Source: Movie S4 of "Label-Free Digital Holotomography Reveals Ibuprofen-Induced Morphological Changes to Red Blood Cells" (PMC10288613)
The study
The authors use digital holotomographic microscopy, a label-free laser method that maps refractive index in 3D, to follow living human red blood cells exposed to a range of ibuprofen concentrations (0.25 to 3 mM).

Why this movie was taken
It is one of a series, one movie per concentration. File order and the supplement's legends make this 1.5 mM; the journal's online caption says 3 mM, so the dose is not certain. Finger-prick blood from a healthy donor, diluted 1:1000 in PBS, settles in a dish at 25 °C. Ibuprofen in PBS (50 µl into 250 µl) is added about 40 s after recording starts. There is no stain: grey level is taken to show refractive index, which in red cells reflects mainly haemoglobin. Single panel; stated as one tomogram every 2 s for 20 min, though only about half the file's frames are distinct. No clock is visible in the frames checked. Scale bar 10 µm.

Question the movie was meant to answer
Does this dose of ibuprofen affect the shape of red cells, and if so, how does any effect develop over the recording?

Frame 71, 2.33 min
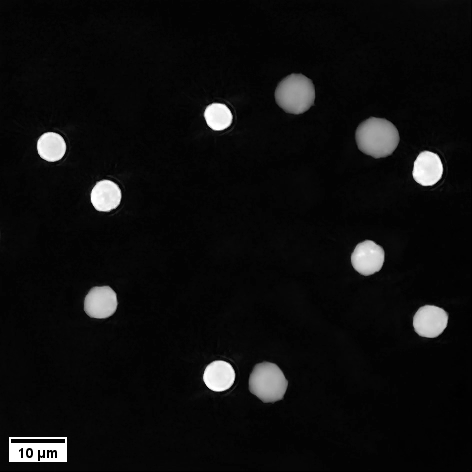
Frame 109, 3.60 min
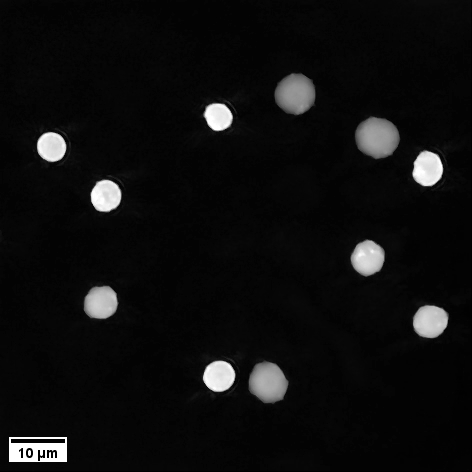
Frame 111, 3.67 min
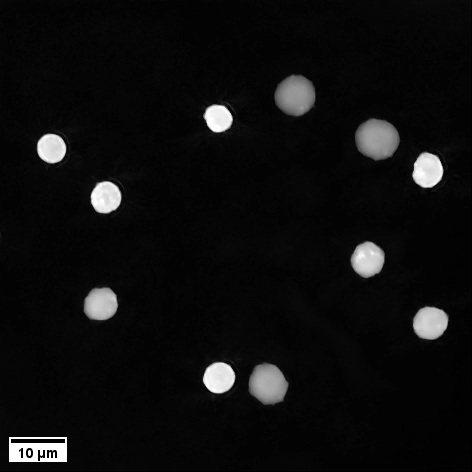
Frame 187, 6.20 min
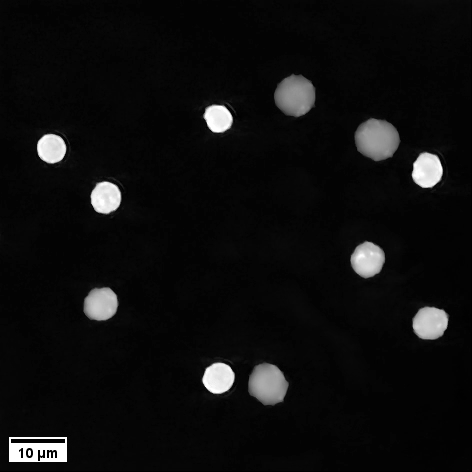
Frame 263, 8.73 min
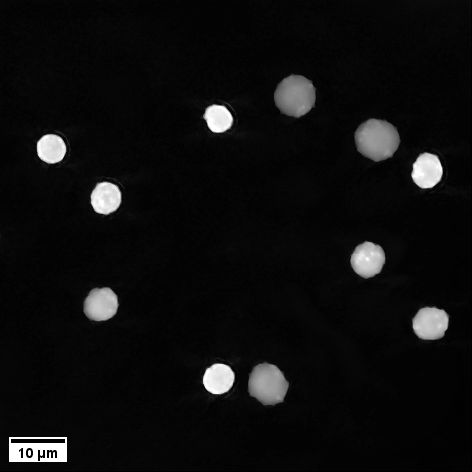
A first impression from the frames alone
Red cells overshoot, then only the less rounded ones slowly relax while still crenated. Frames: after blunting by about 1 min, the broad cells re-widen by about 0.36-0.56 µm and the intermediate cells by about 0.2-0.3 µm between 2.3 and 11-14 min, and their points sharpen. The most rounded cells stay within 0.1 µm and no dimple returns. Established: an echinocyte moving back from the spherical end should both widen and show more distinct spicules. Inference: outer-leaflet excess falls slowly, through drug or lipid reaching the inner leaflet or dilution of an initially concentrated plume, while the near-spherical cells are trapped, perhaps by membrane loss. Selectivity within one field argues against focus drift. Glass spreading of the flatter cells is the main rival.

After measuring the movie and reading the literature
Red cells partly relax after ibuprofen overshoot
After a high ibuprofen dose quickly rounds up red cells, 6 of 11 cells in this field slowly widen again while staying spiky and the 5 most compact hardly widen; the overall dip and partial relaxation are already plotted in the source paper.

Tests that would decide the cause could not be run: this movie gives no per-cell 3D area, volume or sphericity, and there is no premixed drug, washout or PBS vehicle. What follows is a shape description with an inferred cause.

After ibuprofen arrives all 11 cells contract, mostly by 1 minute. From 2.3 to 19.6 minutes the three broad cells widen by 0.31-0.48 µm and three intermediate cells by 0.20-0.26 µm; the five most compact change by -0.03 to +0.12 µm (corrected with the bar). Noise is about 0.01 µm, and the pattern survives removal of shared steps. The six widening cells dim while summed signal changes 0 to -5%, so flattening is the likely meaning (inference).

The claim about points is only partly right. Outlines roughen in 10 of 11 cells, including all five compact ones, so compact cells are not inert. But two of three intermediate cells do not sharpen, earlier blunting is measured in only 6 of 11, and roughening does not track widening. 'Trapped' round cells are therefore not supported.

The field is 3 mM, from the layout of Fig. 4E and cell counts in Table S6. At 1.5 mM, 10 of 12 cells re-widen and 10 of 12 roughen, but selectivity is not significant and summed signal falls 2-16%. At 0.25 and 0.5 mM, 20 of 20 widen but 19 of 20 lose roughness: true recovery. The 1 mM movie was not opened.

The source paper already plots the dip and partial relaxation: a 1.5 mM cell whose sphericity falls from 0.95 to 0.91 while volume is nearly flat, small trends at 3 mM and Movie S7, where a near-sphere turns bumpy. One 1.5 mM field with slow onset shows no clear overshoot. The text stresses that spicules never dissolved. Only the comparison of cells within a field seems unreported.

The best reading is a partial step back along the echinocyte series. Reversibility until spheres shed buds is known. Mixing of the dripped bolus is the likeliest cause, loosely supported by the slow-onset field and by urea, but leaflet redistribution is not excluded. Spreading is less likely on a polymer dish, yet water is an imperfect control, and 8 of 10 cells at 0.25 mM end wider than they began. Starting width predicts re-widening almost as well as width at the minimum, so the selectivity may simply reflect starting shape. Interest is low to modest.

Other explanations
1. Surface spreading of flatter cells (about 12%, or a contribution). Against: dish is polymer ibiTreat; water-treated cells do not flatten (Fig. S9); summed evidence of bumps is not explained by spreading. For: the top broad cell ends about 0.16 µm wider than it began, and 8 of 10 cells at 0.25 mM also end wider than at start. Water is hypotonic, so swelling could mask spreading; it is not a clean vehicle control.
2. Focus, reconstruction or display drift as the whole cause (about 5%). For: shared steps of about 0.1 µm. Against: survives subtraction and three thresholds.
3. Swelling (about 5%). Against: summed signal flat to falling here; volume flat in the one 1.5 mM cell. Not measured per cell at 3 mM.
4. Membrane loss limiting compact cells (about 15% contribution). For: surface area stays far below baseline in Fig. S5D. Against: re-crenation in 5 of 5; apparent area loss may be segmentation smoothing over spicules.
5. Selectivity from geometry or starting shape (about 50% contribution). For: starting width predicts gain almost as well as width at minimum (0.83 against 0.90), so depth of overshoot cannot be separated from initial flatness.

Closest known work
PMC10288613 (source; opened): same movie and same dip and slow relaxation in field averages and one 3D cell. Left as new: only the per-cell comparison in one 3 mM field (6 of 11 widen, 5 hardly).
PMC6474605 (opened), nearest outside paper: states echinocyte changes are reversible until sphero-echinocytes become smooth spheres by shedding buds and vesicles, and sets out bilayer-couple theory. Same shape logic; a model, with no drug time course.
PMC11854928 (opened): saponin, dose-dependent forms, says echinocytes are reversible and spherocytes are not; no relaxation in continued drug seen in passages read.
Abstracts only: PMC8906515 and PMC5989133, small spherical stored cells; PMC12651043, minocycline echinocytes largely reversed by albumin washing.

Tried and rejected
Threshold bloom: rejected, three thresholds agree in order and widening cells dim. Focus drift as whole cause: rejected. 'Compact cells unchanged': rejected, 5 of 5 roughen. 'Every cell blunts, then sharpens': rejected, blunting measured in 6 of 11, and two intermediate cells do not sharpen. 'Shrinkage depth sets recovery': not established (rho -0.60, p 0.051). Inner texture was not relied on: compact cells saturate, and intermediate cells show little change. Half-maximum and threshold-60 outlines failed before drug in several cells (58.68 px) and were not used there. For low-dose movies 2.3 min is not always the minimum. The all-frames run returned nothing, so a check sampled times. The 1 mM movie could not be viewed. Searches in checks found no closer paper. No calls remained for this revision; only existing results were rechecked.

